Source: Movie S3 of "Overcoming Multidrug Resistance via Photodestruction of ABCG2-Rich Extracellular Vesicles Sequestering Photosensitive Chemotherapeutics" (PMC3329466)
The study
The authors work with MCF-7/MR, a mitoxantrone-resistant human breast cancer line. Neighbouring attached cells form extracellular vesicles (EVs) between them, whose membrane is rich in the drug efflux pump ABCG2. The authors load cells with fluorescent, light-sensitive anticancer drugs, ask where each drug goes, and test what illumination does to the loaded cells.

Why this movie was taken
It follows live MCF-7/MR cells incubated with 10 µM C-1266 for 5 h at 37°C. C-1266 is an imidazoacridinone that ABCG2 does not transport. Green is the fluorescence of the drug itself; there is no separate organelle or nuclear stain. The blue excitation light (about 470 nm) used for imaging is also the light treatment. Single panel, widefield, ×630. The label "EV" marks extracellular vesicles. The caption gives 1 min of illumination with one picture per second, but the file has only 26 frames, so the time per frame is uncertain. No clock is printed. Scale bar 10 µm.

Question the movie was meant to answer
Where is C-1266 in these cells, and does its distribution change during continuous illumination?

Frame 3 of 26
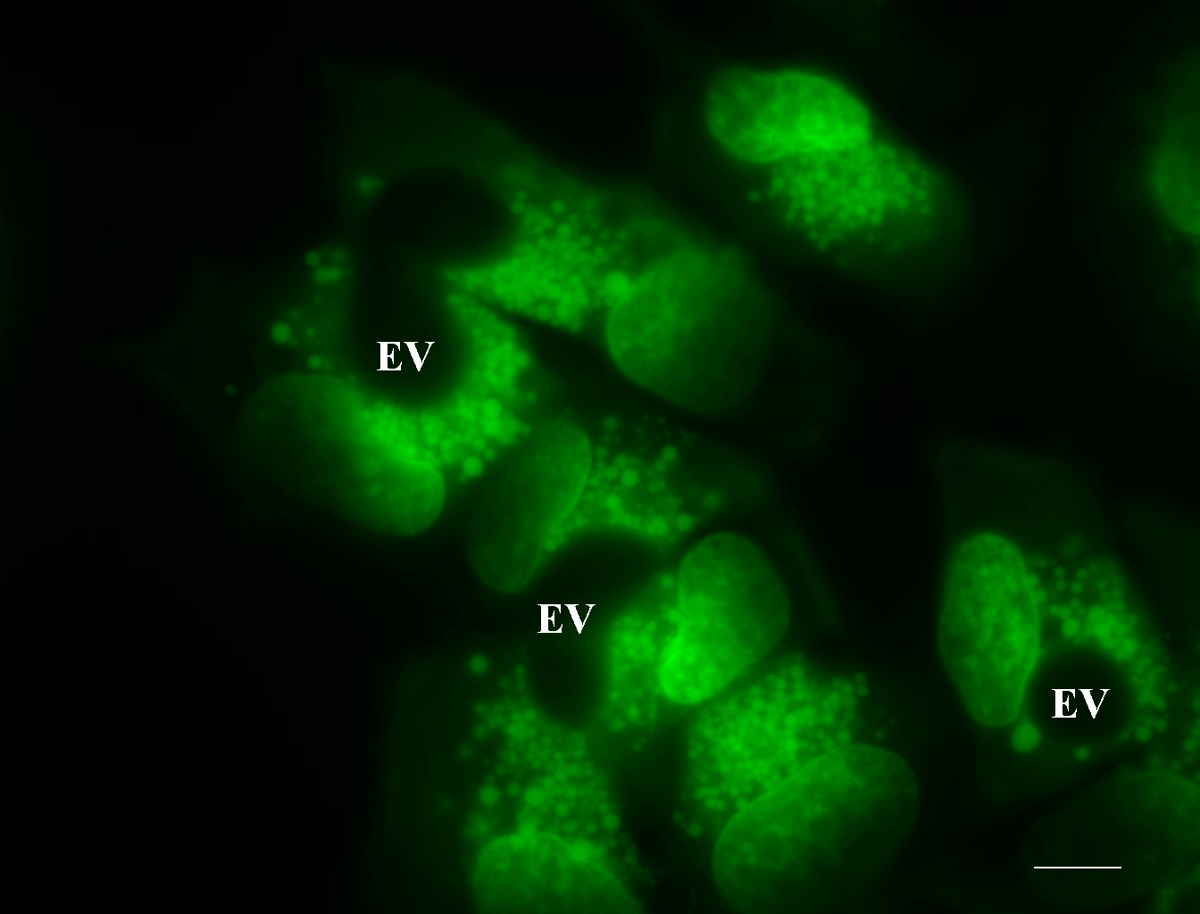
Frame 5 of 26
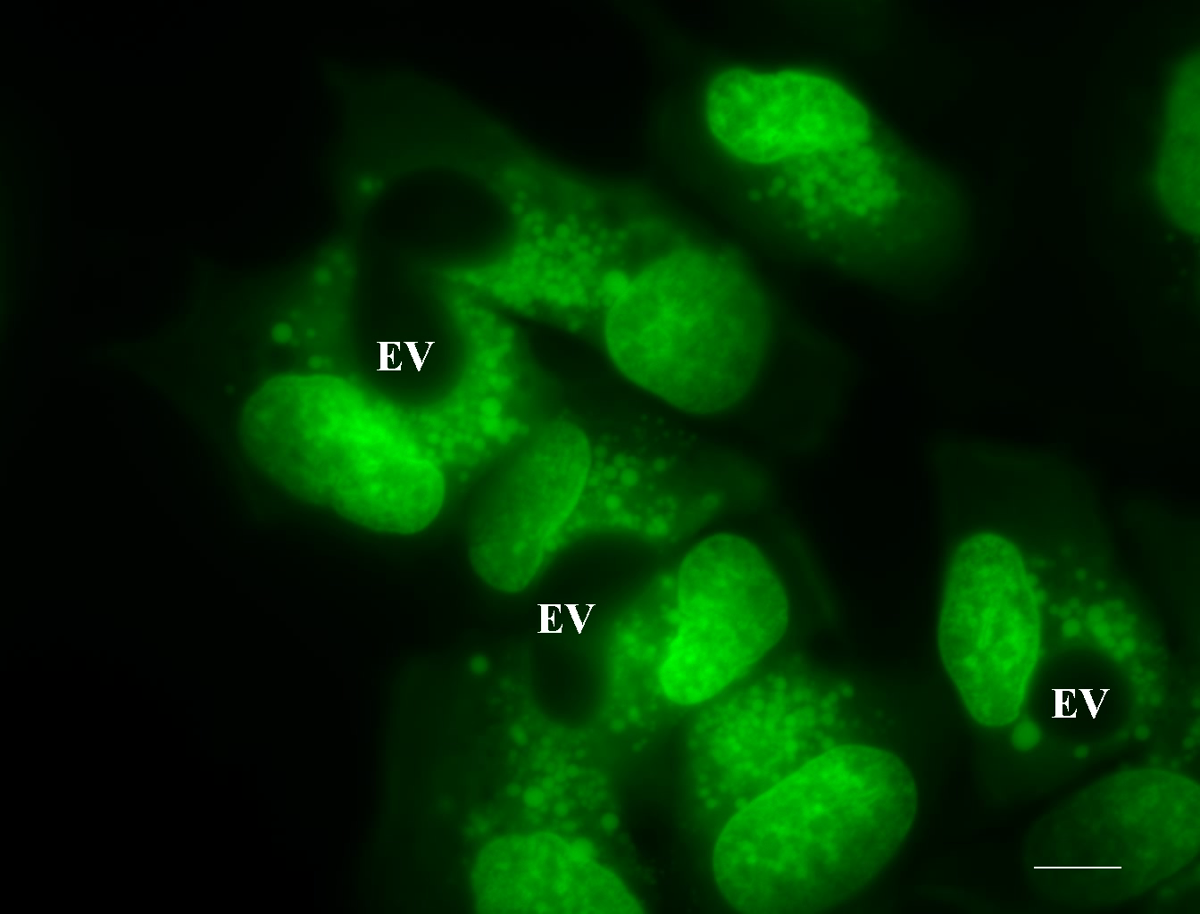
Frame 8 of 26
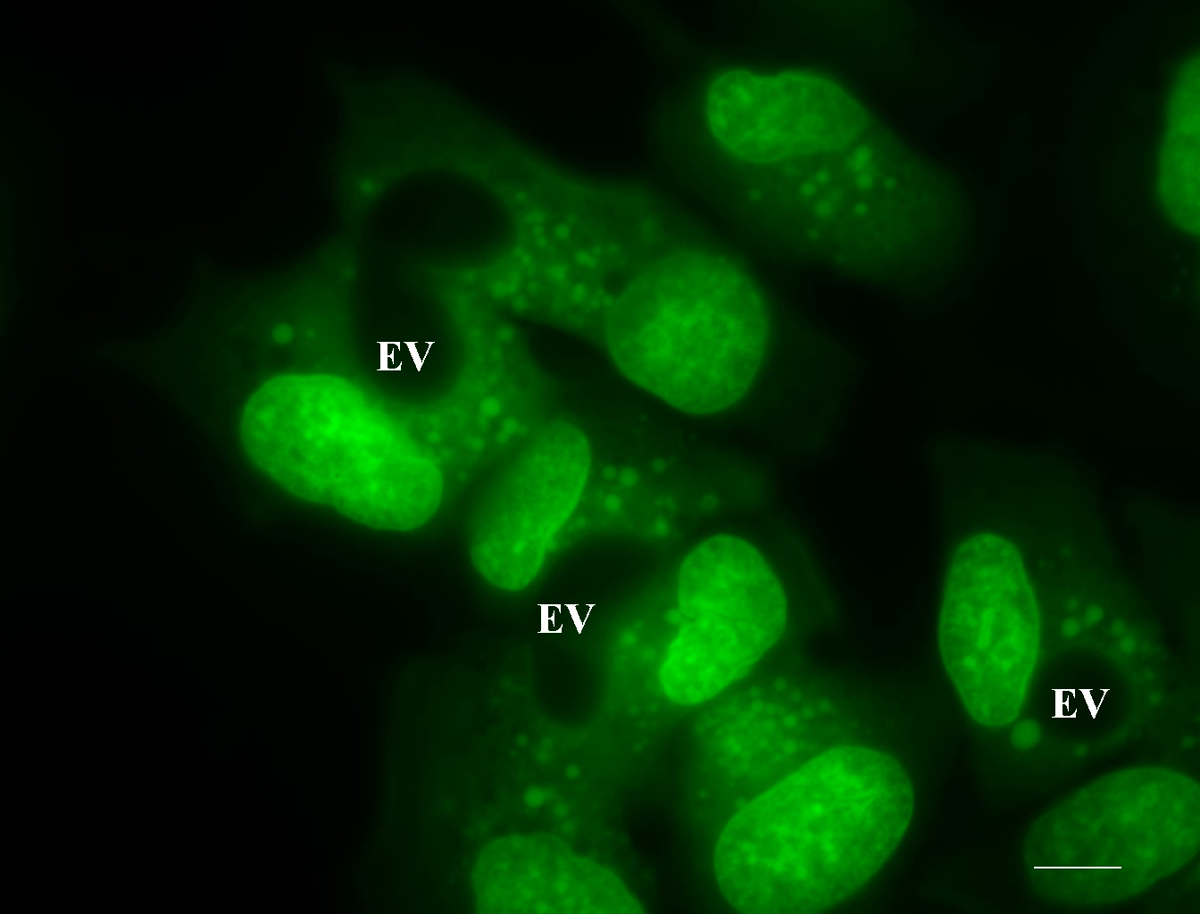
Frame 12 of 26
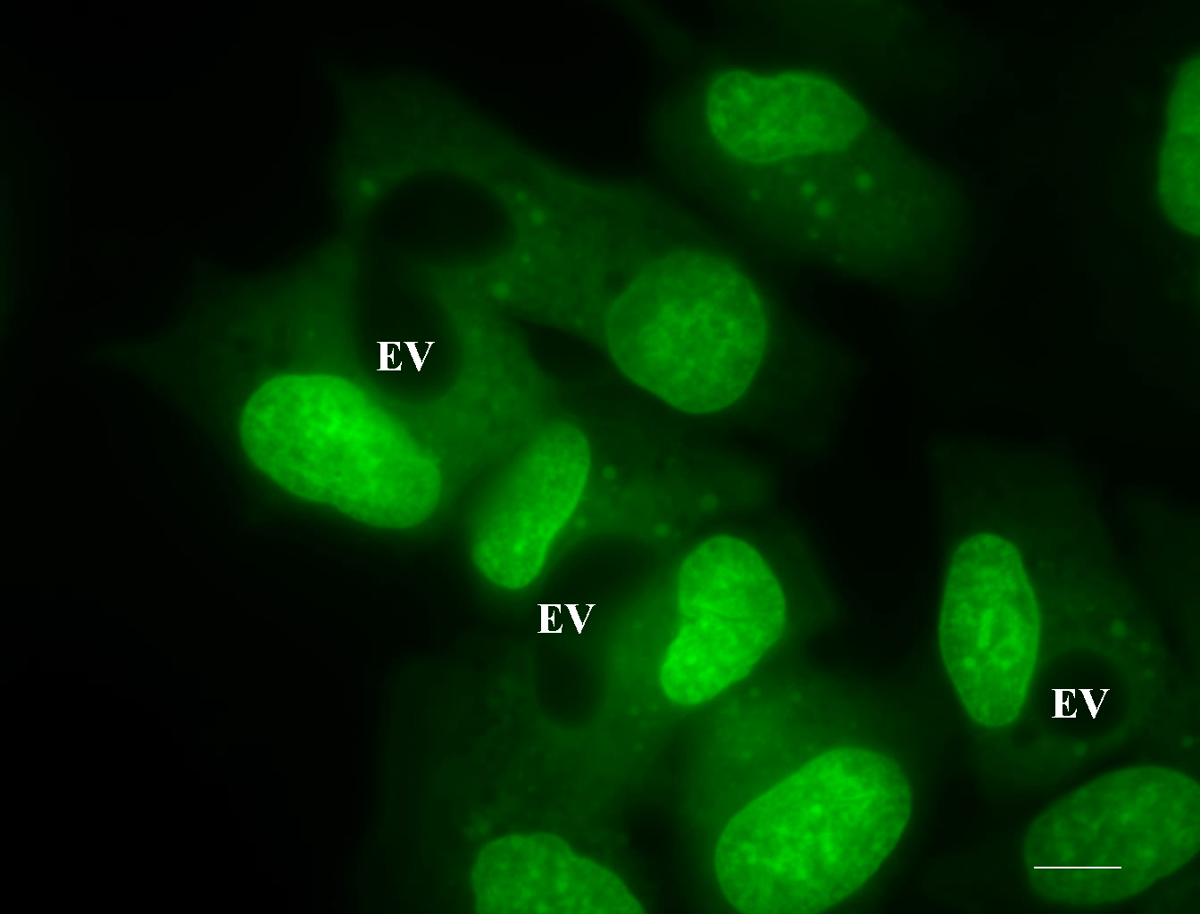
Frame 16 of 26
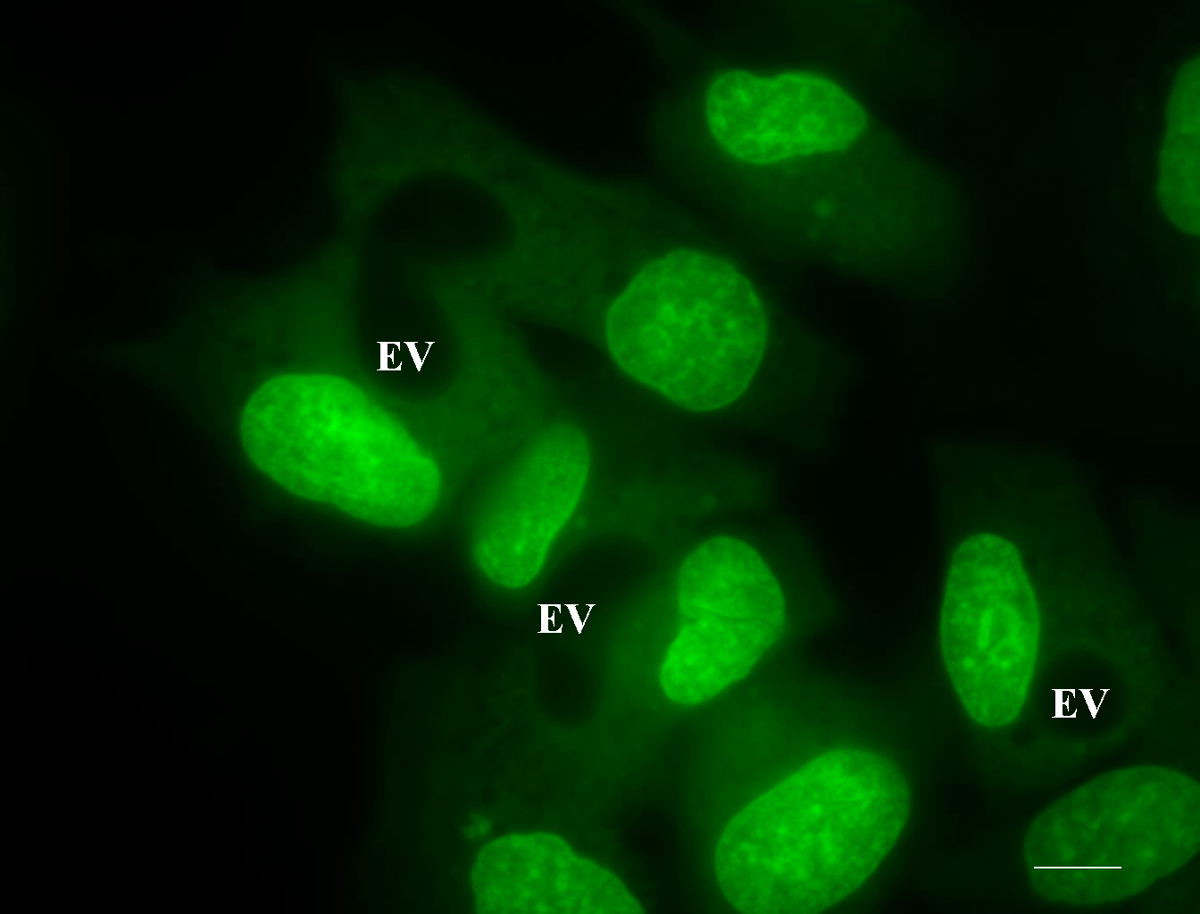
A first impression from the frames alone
Burst vesicles leave dark round ghosts that drug-filled cytoplasm does not refill. Seen: each large vesicle goes from bright to a dark round spot in about one frame, with the cytoplasm below the right-hand one brightening briefly. The dark spot remains while surrounding cytoplasm carries drug signal. Inference: the body stays as a space that excludes drug signal. A freely permeable ruptured vesicle should equilibrate with cytoplasm, so either its membrane reseals, its lumen lacks the binding sites that make drug fluoresce, or drug left inside is quenched or bleached. The first option would mean transient permeabilisation and not destruction.

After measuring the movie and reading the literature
Some light-emptied lysosomes leave dark round spots
Two large drug-loaded lysosomes that empty under light each leave a round spot darker than the drug-stained cytoplasm, probably the emptied organelle, but the cause of the darkness is untested and the movie cannot show whether the membrane reseals.

No marker of membrane, pH or lumen exists in this experiment, so resealing, binding and the cause of the darkness cannot be tested here. What follows is what is seen, then inference.

Lysosomes loaded with the weak base C-1266 lose it abruptly under blue light. Both large vesicles named by the first reader (2 of 2) leave a dark round spot. The right-hand one is bright in frame 10, a diffuse puff in 11 and dark in 12: core 108, 59, 34 against cytoplasm 47, 55, 49. The one by the round nucleus falls from 168 to 57 between frames 6 and 7. Nuclei do not drift. Across 121 loss events the site dips on average below controls, but only 59% fall below the threshold against 26% of controls, and crowding inflates this. Of the 7 strongest pictured dips about 3 look like ghosts. I therefore claim ghosts for large, isolated vesicles and not for all lysosomes.

"Does not refill" holds for 1 of 2. The right-hand ghost keeps most of its contrast but shrinks from 24 to 21 px. The round one falls from 0.33 to about 0.05. A never-loaded extracellular vesicle also fades as cytoplasm dims, but more slowly (0.37 to 0.23 between frames 12 and 23, when the ghost went from 0.25 to 0.05). Partial refilling or shrinkage is plausible.

The organelle probably stays: the paper's bright-field image after light shows a round body about 10 movie px from where the round ghost should be, 1 of 1 ghost checked, by hand. The right-hand cell is outside that image.

Why dark? In the one puff measured the surround gained about half to two-thirds of the lost signal, so bleaching in place is not the whole story, though some is possible. Resealing alone does not explain darkness, because an open vesicle cannot empty below the free concentration outside. The simplest inference is that cytoplasmic fluorescence is mostly bound drug and a de-acidified lumen holds little. Intact, leaky and resealed organelles could all look like this. The right ghost is still brighter than the nearby empty vesicle, so some drug or out-of-focus light remains.

The source paper reports rupture and release and shows, without comment, the residual bodies. The nearest opened paper, PMC4669819, reports the same kind of bursting with sunitinib. Left as new is only the dark remnant. The other three movies follow loaded extracellular vesicles and cannot test it; S1 ends with dark vesicles, S2 and S4 do not.

Verdict: a real but modest shadow. Loss of drug fluorescence is not proof that the organelle is destroyed; transient permeabilisation is not shown.

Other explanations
1. Transient opening, then resealing that excludes drug: about 15% as main cause. For: sharp persistent spot, right ghost holds most contrast. Against: resealing alone cannot put the lumen below cytosol at once; the drug is a hydrophobic weak base; the round ghost may partly refill. Resealing may still occur alongside; not testable here.
2. Drug inside bleached or quenched: about 12%. For: continuous blue light. Against: in the 1 puff measured, surroundings gained about 50-70% of the lost signal. The remaining 30-50% is unaccounted for, so a contribution is possible.
3. No organelle, only debris or a hole: about 6%. Against: bright-field body near the one ghost checked, mapped by hand at low resolution.
4. Focus, drift or compression artefact: about 2% for the two large events; more likely for the small field-wide dips, where crowding contributes.

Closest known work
Nearest: PMC4669819 (opened in passages): light on lysosomal sunitinib gives asynchronous flashes, 'exploding' vesicles, disappearance of lysosomes and cytoplasmic and nuclear gain. Same kind of event; no dark remnant in the passages read. PMC3329466 (source, opened): same event; residual bodies visible in bright field but not discussed. PMC7072415 (opened in passages): cites fusion of photochemically damaged vesicles with intact ones, so such vesicles can persist; different photosensitizer, no ghosts shown. PMC7793540 (opened in passages): review of photo-induced endosomal permeabilisation. PMC7224388 (abstract only): lysosomes restored after LLOMe damage. What is left as new: only the fluorescence-negative remnant, seen clearly in 2 large vesicles and about 3 selected sites. The search was limited to titles and abstracts.

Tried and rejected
Whole-frame registration was dominated by fixed labels; drift re-measured on nuclear crops. A first loss-site script returned nothing, rerun in a check. One misplaced EV region was discarded; the left EV lobe was used. My earlier wording that the ghosts are general is withdrawn: 4 of the 7 strongest pictured dips are unconvincing. My earlier wording that EV fading explains the round ghost's fading is weakened: the ghost fades faster. S4 point readings near labels were not relied on.

